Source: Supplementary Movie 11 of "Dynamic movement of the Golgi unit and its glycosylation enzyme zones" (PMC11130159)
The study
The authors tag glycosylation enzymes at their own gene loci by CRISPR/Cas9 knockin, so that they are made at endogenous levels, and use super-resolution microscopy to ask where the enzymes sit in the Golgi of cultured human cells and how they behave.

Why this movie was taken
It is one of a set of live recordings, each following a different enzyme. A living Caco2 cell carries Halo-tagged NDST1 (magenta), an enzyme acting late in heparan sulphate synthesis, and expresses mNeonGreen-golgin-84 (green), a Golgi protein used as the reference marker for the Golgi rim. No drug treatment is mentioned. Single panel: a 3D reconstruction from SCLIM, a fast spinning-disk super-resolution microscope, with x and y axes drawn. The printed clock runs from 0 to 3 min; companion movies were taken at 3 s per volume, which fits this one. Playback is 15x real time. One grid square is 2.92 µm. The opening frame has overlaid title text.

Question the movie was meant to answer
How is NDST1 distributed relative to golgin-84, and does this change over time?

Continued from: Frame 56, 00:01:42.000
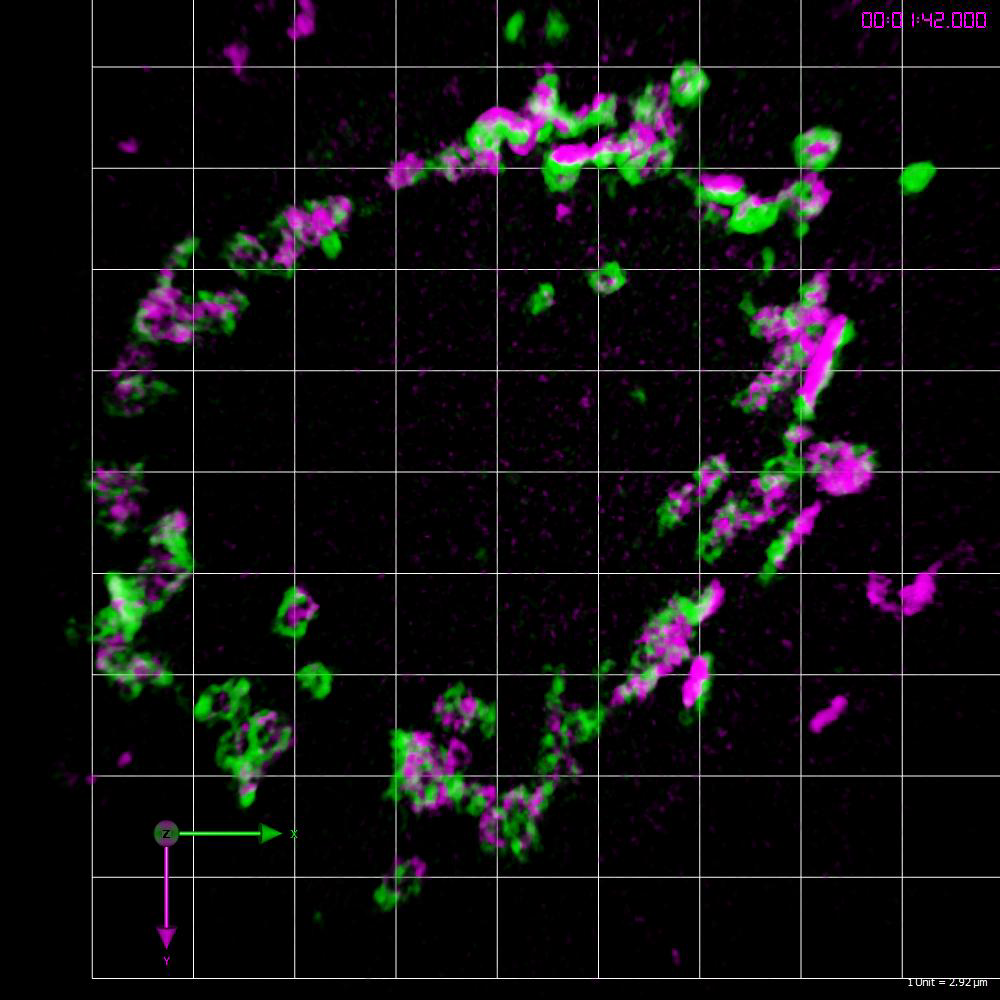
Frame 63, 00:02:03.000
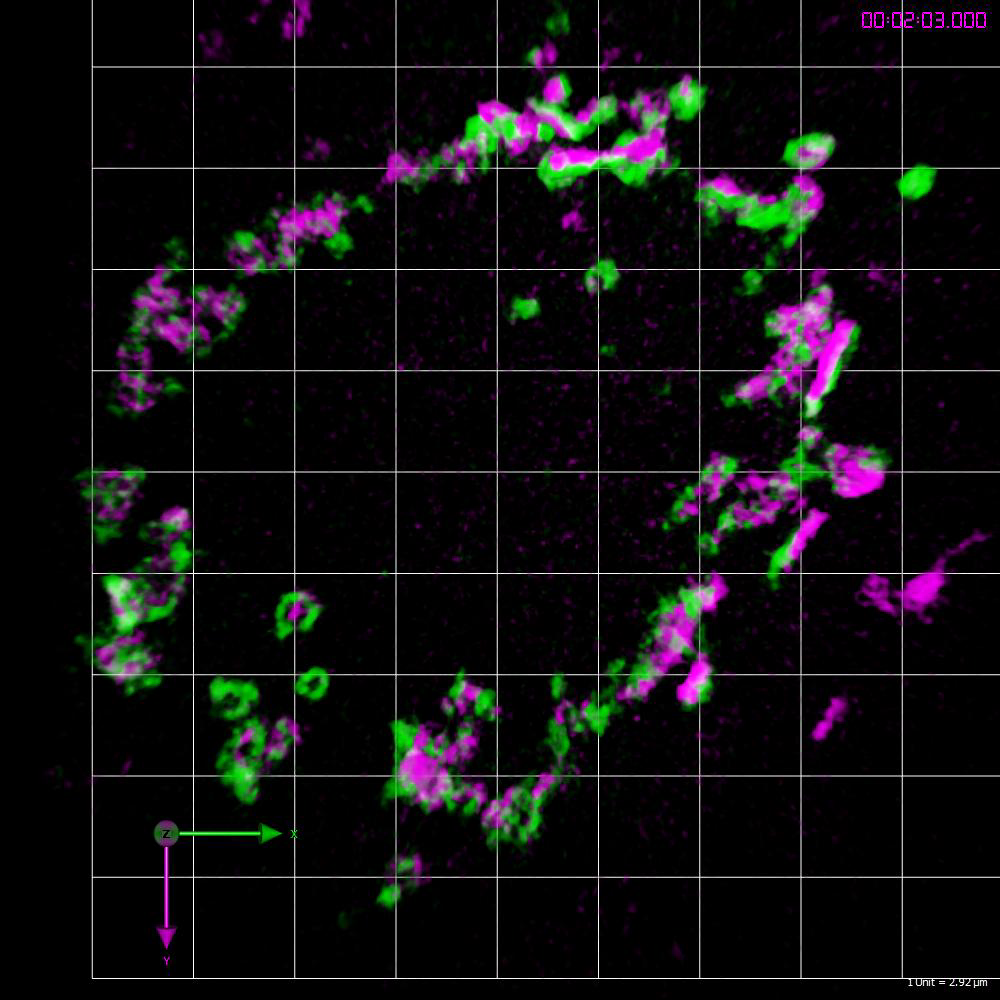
Two neighbouring Golgi units on the upper arc now appear to join, and NDST1 spreads across the junction. By 1:48 the edge-on plate and the patchy unit beside it form one nearly continuous NDST1 band just over 3 µm long, with golgin-84 still mostly on the nucleus-facing side. The bridge narrows and re-forms through 2:03. NDST1 signal falls on the plate's side and rises on the neighbour's, while their total changes little, which would fit enzyme-bearing membrane passing between fused units. They may instead be stacks tilting together or overlapping along the viewing axis. The long plate is unchanged. On the lower flank opposite it, joined golgin-84 outlines separate, leaving a clean ring with little NDST1, while the nearby small ring and the oval on the upper outer flank both still enclose NDST1 within golgin-84.

The NDST1-only ribbon gathers into a compact body, yet its roughly 2 µm extension is clear again, so its fading at 1:42 was not lasting retraction. The interior golgin-84 spot stays put. A second spot appears nearly 2 µm from it at 1:57, and at 2:03 both are visible, so this is a different structure rather than a hop.

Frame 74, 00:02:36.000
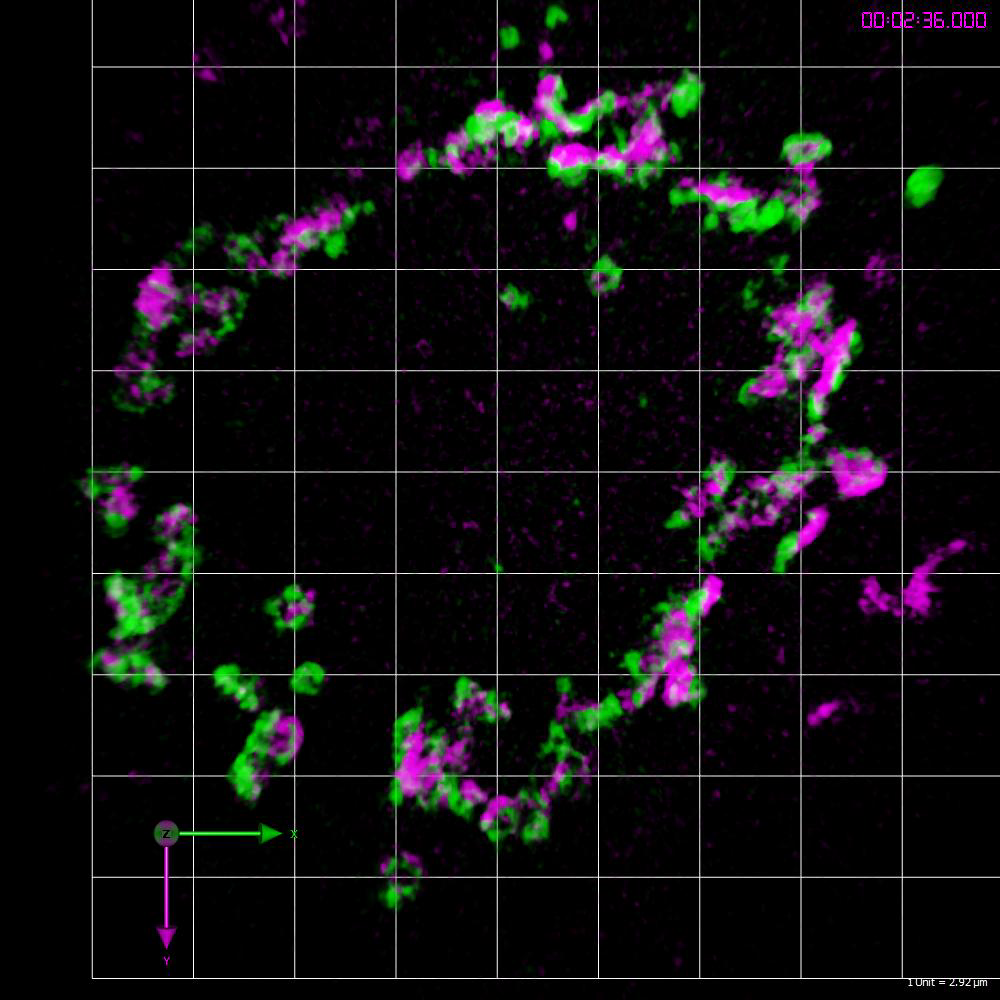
The Golgi stacks keep NDST1 and golgin-84 in separate zones for another 33 s, and two more units reveal them by turning. In the curved unit next to the upper-arc plate, scattered NDST1 becomes a continuous band nearly 2 µm long by about 2:24, with golgin-84 on its nucleus-facing side. On the lower flank opposite the long plate, a mixed unit resolves into NDST1, by 2:36 a ring-like oval, beside a golgin-84 band, as if two levels of a tilted stack came apart in view. The joined upper-arc units stay linked through a narrow, golgin-84-rich neck. The plate's NDST1 has shortened to little over 1 µm, while the partner keeps the larger share of NDST1 and turns patchy. The oval on the upper outer flank still encloses NDST1.

The second interior golgin-84 spot fades at about 2:09, whereas the first stays in place to 2:36, having moved less than 1 µm since 1:12. It is better explained as a docked or static structure than as a carrier under way. The NDST1-only body thins and now merges with a thicker, shorter extension, so its membrane is still being remodelled. The isolated golgin-84 oval still lacks NDST1.

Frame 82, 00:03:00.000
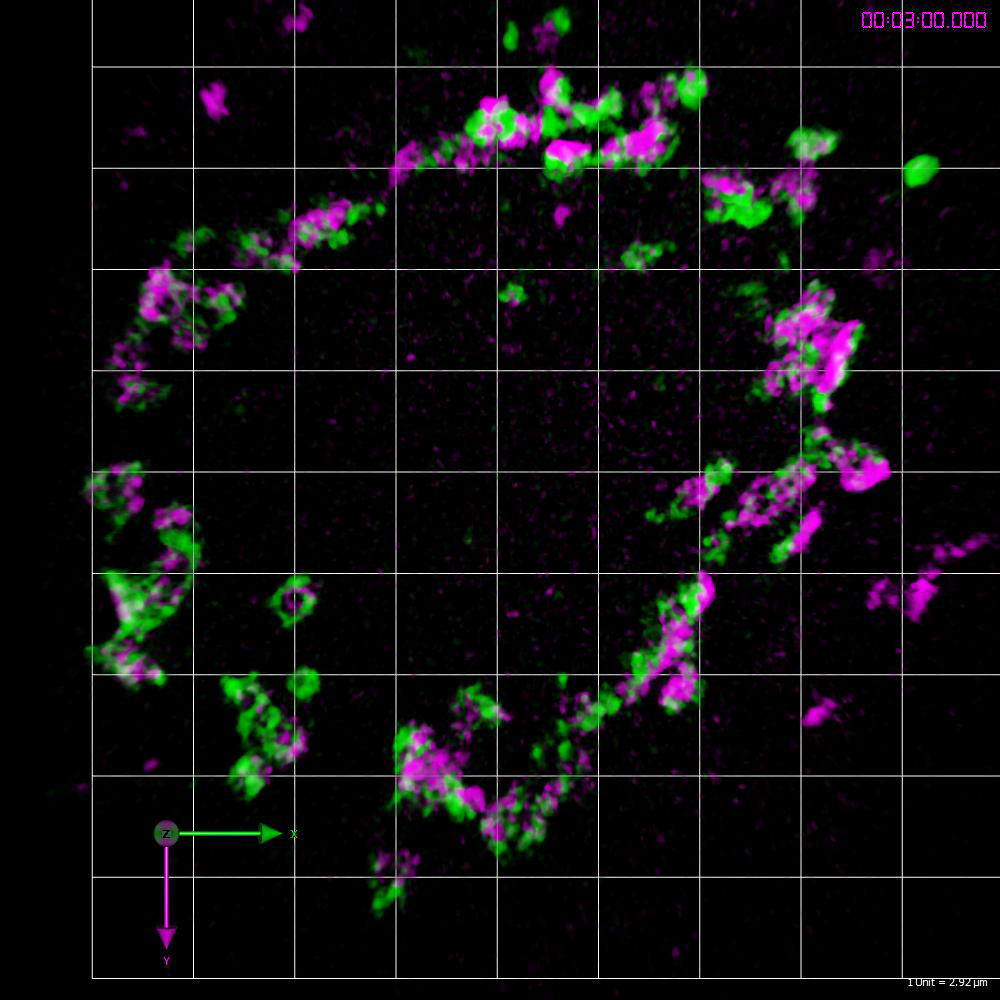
The Golgi reaches the end of the recording with NDST1 still held inward of, or beside, golgin-84 in its clearest units, but shared differently between two of them. In the upper arc the NDST1 bridge breaks by 2:51. The plate is left about 1.2 µm long, with roughly a third less NDST1 signal than before the units joined, and its neighbour has about half as much again. Their total is nearly unchanged, so enzyme may have passed between fused units before they separated, although pose and depth also change these values. The small ring inside the flank nearest the axes, which has enclosed NDST1 for most of the recording, now shows it as a smaller ring within the golgin-84 ring. On the flank near the long plate, the patchy unit narrows again into a band nearly 3 µm long with golgin-84 toward both ends, perhaps again two adjacent units.

The small ring inside the arc drifts about 1.2 µm outward as it flattens, probably tilting. The layered lower-flank unit becomes patchy again, so its separation depended on pose. The NDST1-only extension lengthens and nearly parts from its body, but scission is not resolved. The long plate keeps its zones, and the isolated oval still lacks NDST1. Over 3 min the two markers' overlap does not rise, so the enzyme shows no net shift into the golgin-84 zone.

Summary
The Golgi of this Caco2 cell is a broken ring of cisternal stacks, probably around the nucleus. NDST1 sulphates growing heparan sulphate chains there, while golgin-84, a tether, marks cisternal rims. At 0:00, edge-on stacks hold NDST1 in a plate beside golgin-84 with a thin overlap; other units show NDST1 patches within or along golgin-84 outlines. Over 3 min the stacks jostle and change outline, probably mostly by tilting. In the upper arc, two units join into one NDST1 band from about 1:48 and part again by 2:51, leaving less NDST1 in the original plate and more in its neighbour. NDST1 shows no lasting shift into the golgin-84 zone. A small ring inside the arc grows a golgin-84 tail at 1:03 to 1:06, and a similar tubule lies free at 1:09. A golgin-84 spot then stays near that place from 1:12 to the end. Outside the Golgi ring, an NDST1-only body extends a thin process, clear from 1:30 and nearly separate at 3:00.

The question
NDST1 lies mostly beside golgin-84 or inward of it, and this relation holds while the stacks move. The edge-on plates at 0:24, 1:09 and 2:03 show separate zones best, with peaks about 0.3 µm apart. Two units enclosing NDST1 within golgin-84, a small ring from about 0:24 to 3:00 and an oval from 1:42 to 2:36, favour an interior enzyme and a rim tether, as for Golgi enzymes in HeLa mini-stacks (PMC6294550). The band at 1:24 and 3:00 is weaker support, because it may be two adjacent units. In this projected view the correlation of the two markers is low and does not rise (about 0.16 to 0.12). The movie therefore argues against overall redistribution between zones in 3 min, while NDST1 may move between units. It answers only partly where NDST1 sits: many units look mixed, and without cis and trans markers, side-by-side zones could reflect different cisternae as well as interior versus rim.

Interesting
First, the two upper-arc units that join and part seem to exchange NDST1: the plate's signal falls by about a third and its neighbour's rises by about half, with little change in total. This would fit fusion, sharing and separation of Golgi units. I am confident of the changed outlines, moderately of the transfer, since tilt and depth also alter signal. Photoactivating NDST1 in one unit before contact would test it.

Second, neighbouring units carry unequal NDST1: two small golgin-84 rings on the lower flank at 2:03 hold little, and an isolated golgin-84 oval has almost none throughout. Units may differ in enzyme content, or golgin-84 expression may create extra structures. I am confident of the difference, not its cause. Imaging endogenous golgin-84 with other enzymes would test this.

Third, the NDST1-only body extends a process at least 2 µm long, reaching the edge of the field. It could be a Golgi tubule carrying enzyme, probably in a neighbouring cell without the marker. The extension is clear; its identity is uncertain. A membrane label, a second Golgi marker and nocodazole would show whose it is and whether microtubules support it.

